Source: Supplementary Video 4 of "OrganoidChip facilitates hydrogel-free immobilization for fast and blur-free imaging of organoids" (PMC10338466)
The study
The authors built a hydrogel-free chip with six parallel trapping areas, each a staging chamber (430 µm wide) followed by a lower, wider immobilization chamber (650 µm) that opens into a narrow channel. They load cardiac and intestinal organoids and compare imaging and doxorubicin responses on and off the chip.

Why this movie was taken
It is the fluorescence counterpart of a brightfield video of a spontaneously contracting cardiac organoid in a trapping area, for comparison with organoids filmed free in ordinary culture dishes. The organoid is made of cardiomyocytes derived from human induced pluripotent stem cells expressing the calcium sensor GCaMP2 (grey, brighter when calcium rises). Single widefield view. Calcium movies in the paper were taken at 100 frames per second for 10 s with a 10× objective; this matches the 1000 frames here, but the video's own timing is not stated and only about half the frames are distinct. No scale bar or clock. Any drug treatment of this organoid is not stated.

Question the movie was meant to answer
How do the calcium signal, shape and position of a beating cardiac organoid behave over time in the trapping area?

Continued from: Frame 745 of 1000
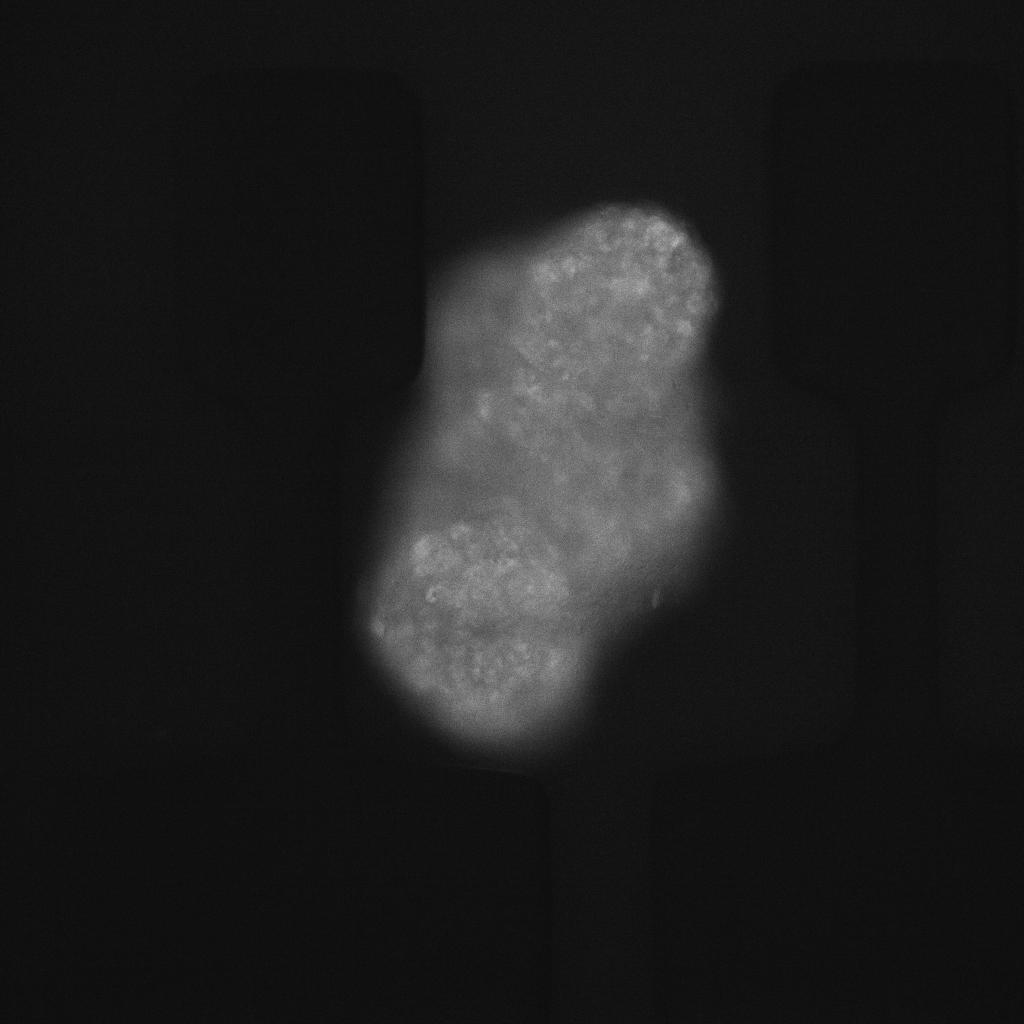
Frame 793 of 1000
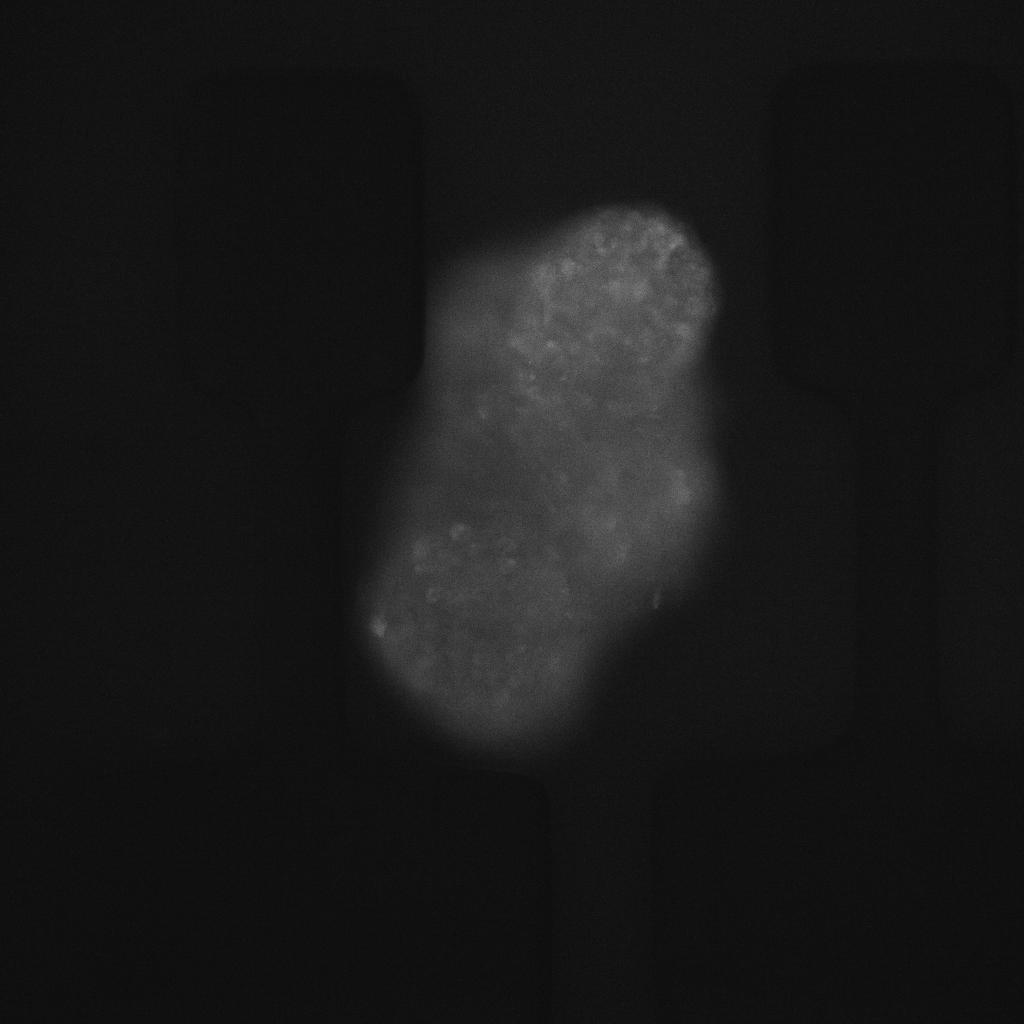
The organoid peaks, contracts and relaxes in its fifth beat, and its regions again relax in the established order. The lower lobe's GCaMP2 signal crests near frame 750 and is fading by 761, when the upper lobe and middle flank are about at their brightest. These regions stay bright at 769, then fall steadily. By frame 793 the lower lobe is near rest while the upper lobe is still clearing, with the same oblique border across the waist.

Counted from the early upstroke, this matches the third and fourth beats closely, and peak brightness agrees to within about 1 per cent. No strong-weak alternation is apparent, so at this slow rate the sarcoplasmic reticulum probably refills, and the L-type channels recover, before each beat, even in the regions with longer transients. The lasting regional difference therefore probably reflects a fixed cell property, most simply action potential length, rather than incomplete recovery.

The lobes again draw together by about 10 µm, the lower lobe turning back near frame 763 and the upper, which holds calcium longer, near frame 773. Shortening is therefore as repeatable as the calcium signal and lasts longer where calcium lasts longer.

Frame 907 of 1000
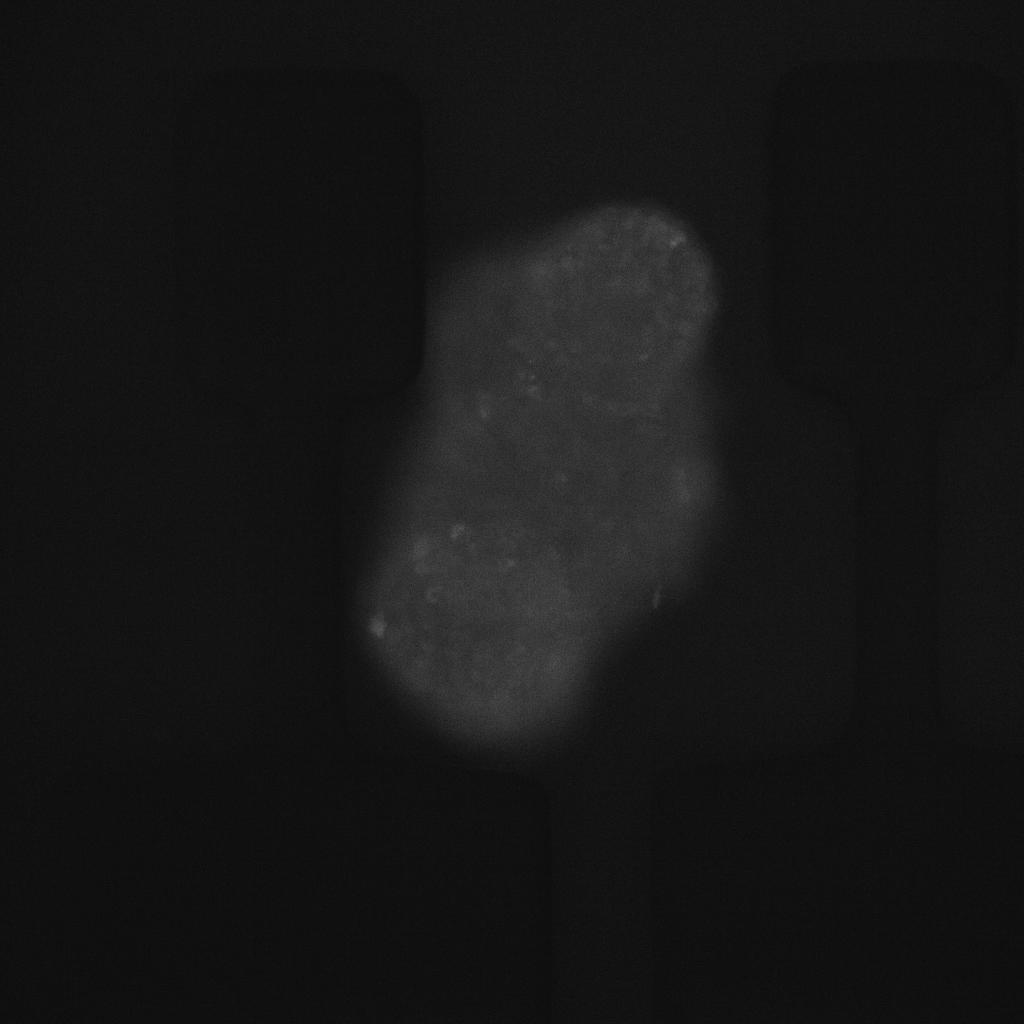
The organoid finishes clearing the calcium of its fifth beat, rests, and probably begins a sixth. The upper lobe and middle flank lose most of their remaining GCaMP2 signal by frame 812, and the tissue stays dim and nearly even from about frame 831 to 888. At frame 907 the signal is slightly higher, most clearly in the lower lobe. Part of that rise is the slow creep that the lower lobe and waist show before every beat, so on its own it makes an upstroke only probable.

If it is one, the fifth interval is about 169 frames, like the fourth. Intervals would then run from roughly 166 to 178 frames, averaging about 1.7 s or 35 beats per minute at the paper's rate. That fits a stable dominant pacemaker with small variation in the time its cells take to reach threshold, and argues further against progressive slowing. The repeated creep makes the lower lobe and waist the best candidate for its site, without proving it.

Resting calcium shows no visible build-up after five beats, and no local flare appears in the rest. The outline and landmarks again return to the same positions, so the trapped organoid is not drifting.

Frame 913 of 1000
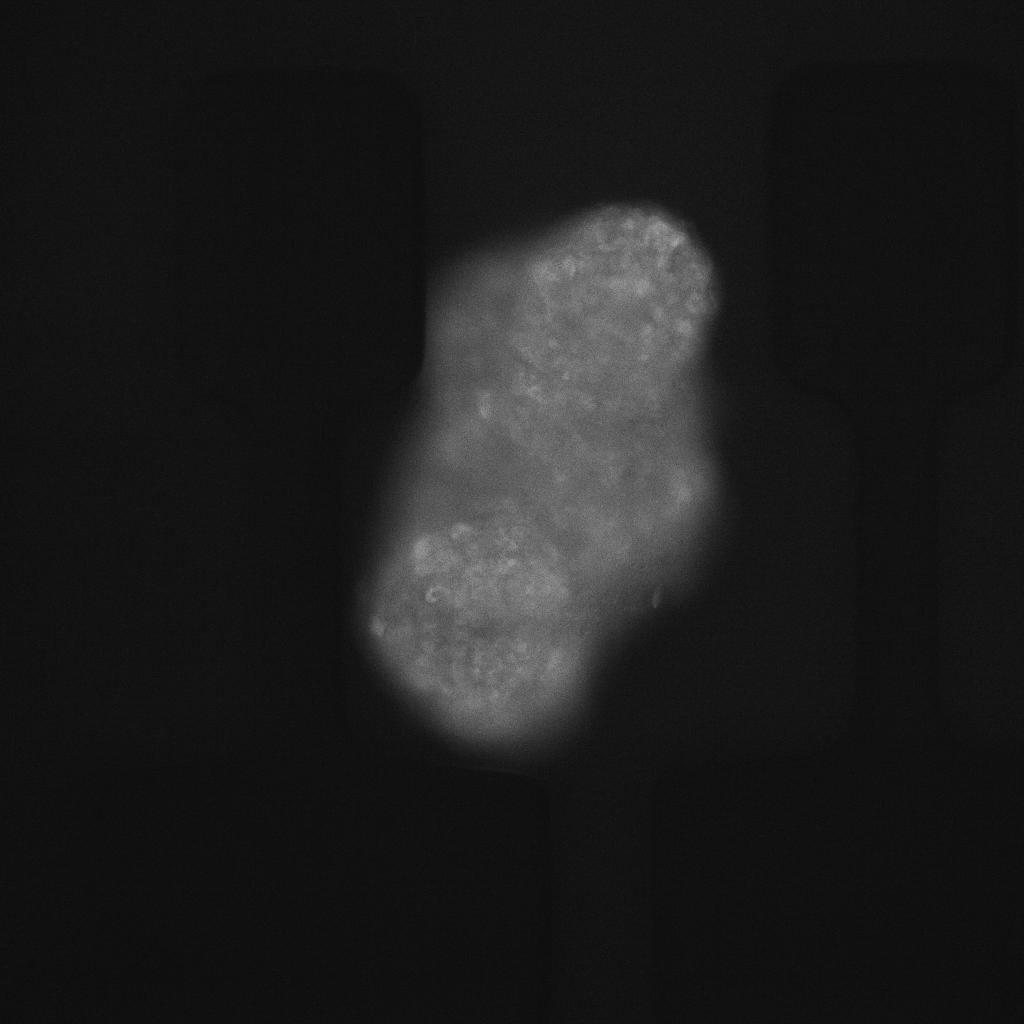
The organoid is firing its sixth beat, confirming that the slight rise at frame 907 included the foot of an upstroke. Cardiomyocytes in both lobes, the waist and the middle flank load calcium together. GCaMP2 rises a little in both lobes by frame 908, climbs steeply by 911 and is still rising at 913. The upper lobe joins the fast upstroke within a frame of the lower lobe, so the upstroke itself gives no good evidence of a leading site.

All six upstrokes recruit the whole visible tissue, and their five intervals stay within about 166 to 178 frames. This again fits one dominant pacemaker driving electrically coupled cells, with sarcoplasmic reticulum release probably supplying much of the fast rise. The lower lobe is not yet fading, so its earlier relaxation is untested in this beat.

The lower lobe's cells have just begun to move, by 1 to 2 µm toward the waist, and the upper lobe has not, as at the same stage of earlier beats. The lower-flank speck and marginal sliver again show no clear transient.

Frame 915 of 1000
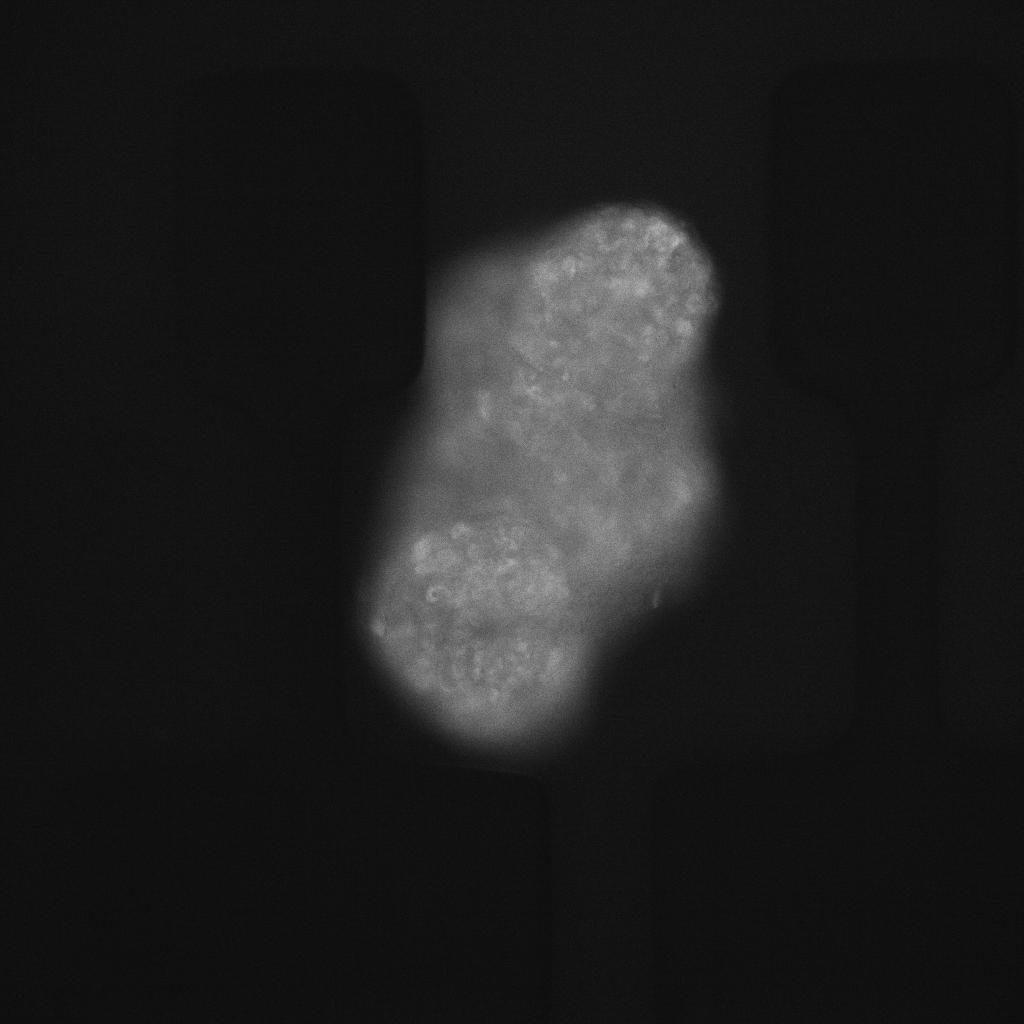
The organoid is still on the upstroke of its sixth beat: cardiomyocytes in both lobes, the waist and the middle flank take on more cytosolic calcium, and GCaMP2 brightens by a similar modest step in all of them over two frames, about 20 ms at the paper's rate. Calcium entry and sarcoplasmic reticulum release therefore probably still outpace removal by SERCA and the exchanger everywhere, although slow sensor binding could prolong the apparent rise.

The lower lobe, which crested first in earlier beats, has not begun to fade, so its shorter transient remains untested here. Its cells are now more than 2 µm nearer the waist and the upper lobe has moved by less than 1 µm, so myofilaments are beginning to shorten the tissue in the usual order.

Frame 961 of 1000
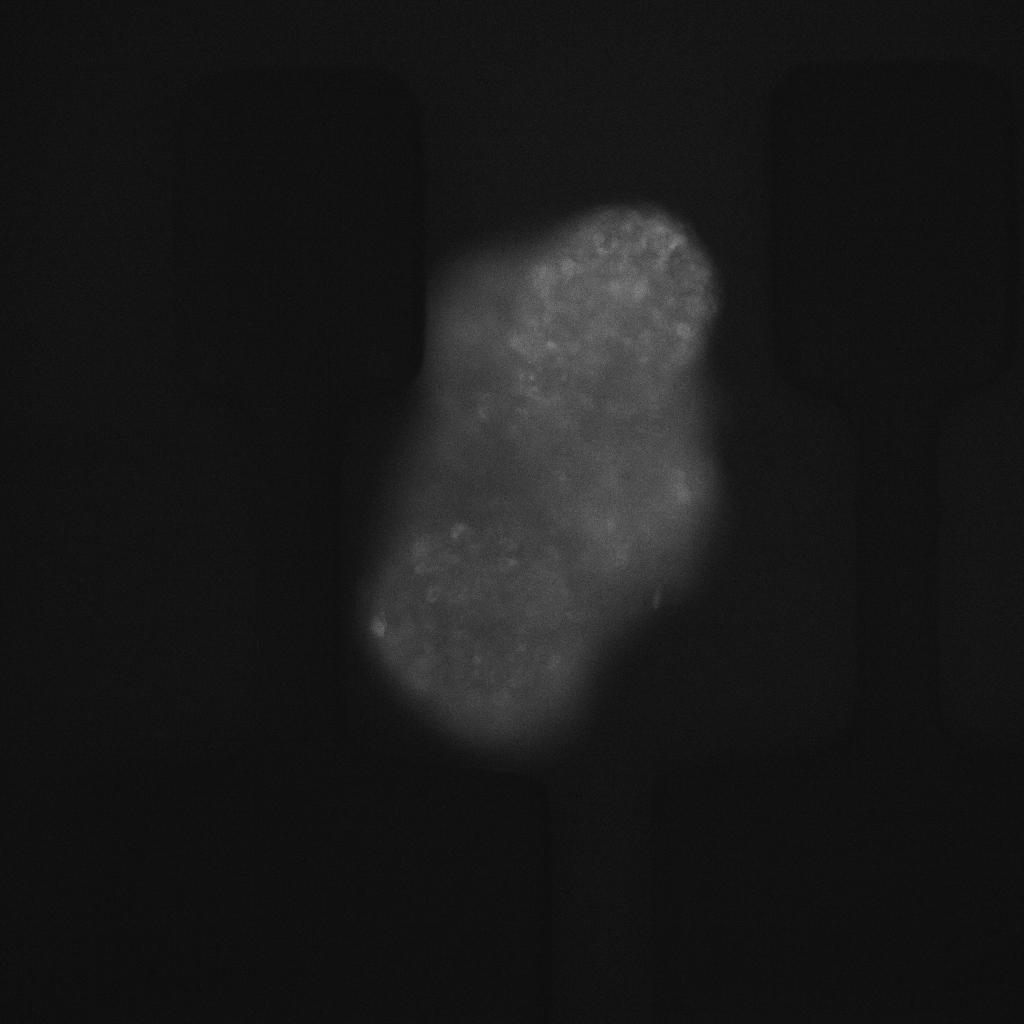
The organoid peaks, contracts and relaxes in its sixth beat, with the same regional order as in earlier beats. The lower lobe's GCaMP2 signal crests near frame 919 and is fading by 930, when the upper lobe and middle flank are about at their brightest. These regions stay bright at 938, then fall, and at 961 the lower lobe is near rest while the upper lobe is still clearing calcium.

The oblique border is clearest at frame 938, between the bright flank and the already dim waist, and relaxation time changes across it over only about 100 µm. In well-coupled heart tissue, current through gap junctions tends to even out action potential durations between neighbours. So sharp a step therefore suggests either that coupling across the border is weak but still enough to pass each beat, or that the regions differ mainly in calcium release rather than voltage. A difference in SERCA alone fits less well, because both sides fall at about the same rate once they start. Recording voltage would help separate these.

The lobes converge once more, the lower furthest near frame 933 and the upper near frame 941. At 961 the upper lobe remains about 4 µm short of its resting position while the lower is nearly back. The lower-flank speck merely re-emerges as its neighbours dim.

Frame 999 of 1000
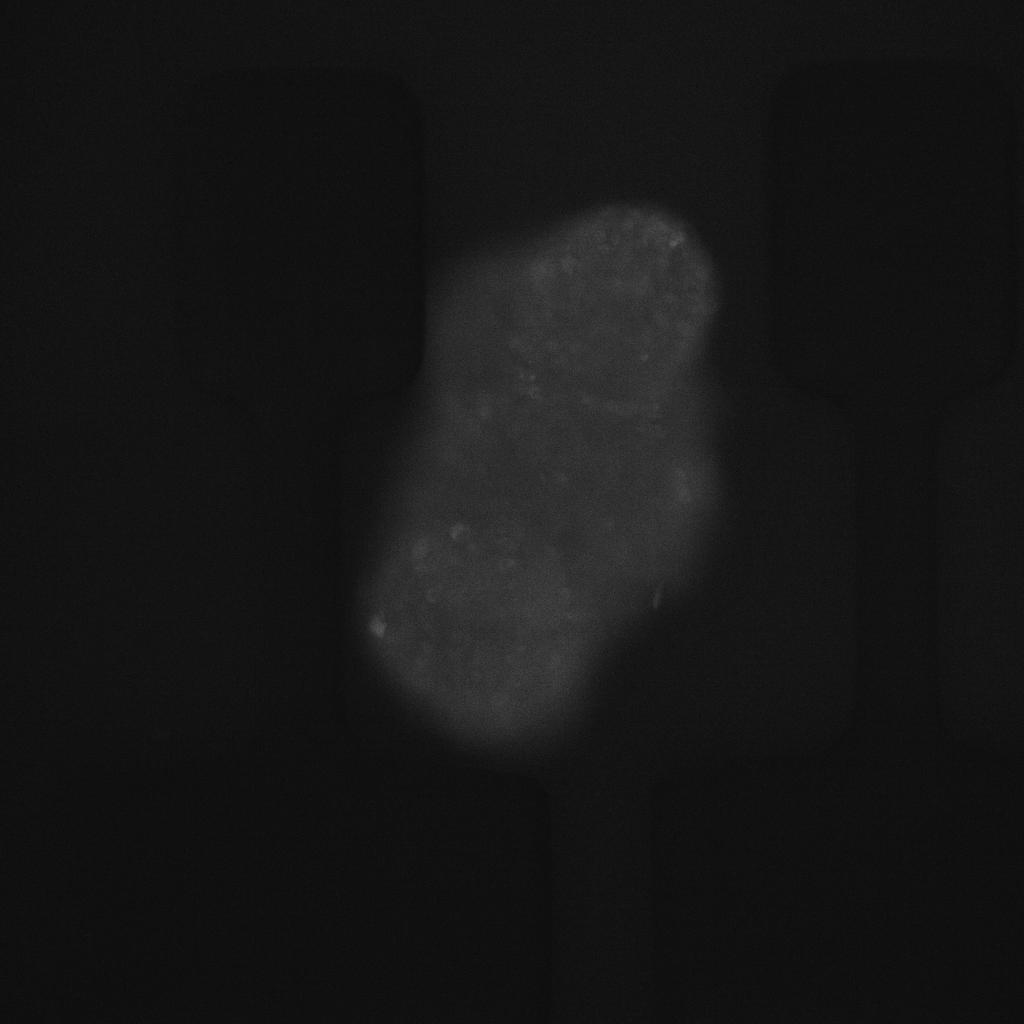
The organoid clears the calcium of its sixth beat, lengthens and returns to diastole. The upper lobe and middle flank lose GCaMP2 signal fastest up to about frame 974, then more slowly, and level off near frame 986. The lower lobe, already near rest, dims only slightly. This slowing decline fits removal by SERCA and the sodium-calcium exchanger, which falls off as cytosolic calcium drops, smoothed by the sensor. The upper lobe's cells move back from about 4 µm to within 1 µm of rest by frame 987, so its shortening ends as its calcium clears.

The oblique border disappears once the regions with longer transients empty, so it reflects transient timing rather than a lasting difference in resting signal. A faint line across the base of the upper lobe lies within that region and does not explain the border. It sits where the staging chamber steps down into the immobilization chamber, so it is probably tissue lying over the step rather than a fusion seam.

At the established interval, a seventh beat would fall near frame 1075, after the movie ends. Across six joint beats the trapped organoid keeps a fairly steady rhythm, shortens and recovers each time, and shows no net drift.

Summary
The organoid paces itself. Pacemaker-like cells probably depolarize spontaneously, and gap junctions probably carry each action potential through the tissue. Calcium entry, probably with sarcoplasmic reticulum release, brightens GCaMP2; SERCA and the sodium-calcium exchanger then restore rest. Those molecular steps are known from other cardiac work; the movie shows the calcium rhythm and the shortening that follows it.

After resting until at least frame 53, the organoid fired six tissue-wide beats, with upstrokes beginning near frames 56, 222, 392, 570, 738 and 907. The intervals of about 166 to 178 frames equal roughly 1.7 s, or 35 beats per minute, if the file plays at the paper's 100 frames per second. Both lobes began each upstroke within about a frame. The lower lobe crested about 12 frames after onset, the upper lobe and middle flank about 22, and these stayed bright for roughly another 10. The whole tissue was back at rest about 75 to 85 frames after onset, without calcium build-up.

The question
The movie answers much of this. Calcium: six joint, fairly regular transients whose peaks agree within about 1 per cent, with rest at frames 1 and 999, upstrokes at 229 and 571, and regional relaxation at 793. Shape: each beat draws the lower lobe about 4 µm and the upper lobe about 6 µm toward the waist, 1 to 2 per cent of the length, greatest 30 to 36 frames after onset (near frames 87 and 939). Position: landmarks return to within about half a micrometre each time, so there is no in-plane drift. A single widefield view could miss out-of-plane motion.

The brightfield movie of this organoid also shows it contracting, with local shifts of similar size. In another movie of the paper, an organoid with no chamber walls in view drifts by almost half its length in about 20 beats. That fits stabilization by the trap, but it is a different organoid. If each distinct image was one 100-per-second exposure, all times here would halve.

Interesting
First, the lower lobe and the waist opposite the bright flank stop rising and fall earlier than the upper lobe and flank, across a repeatable oblique border (frames 275, 793, 938). The late falls then run at similar rates, so action potential or release duration is a likelier cause than SERCA, although slow GCaMP2 could hide differences in removal. I am confident of the pattern, not the cause. Simultaneous voltage and calcium imaging, then connexin 43 staining, would test it.

Second, the lower lobe and waist brighten slowly by about 3 to 5 per cent before each upstroke, while the upper lobe and flank barely change. This could be late-diastolic calcium entry or release near the pacemaker; local releases are part of automaticity in iPSC-derived cardiomyocytes (PMC13466060). I am confident that the rise repeats, less so of its meaning. Faster imaging, with HCN channels or ryanodine receptors blocked, would test it.

Third, intervals vary by several percent while transients and shortening stay alike, so the variation probably lies in diastolic pacemaking. Confidence is low with five intervals; longer recordings would help.

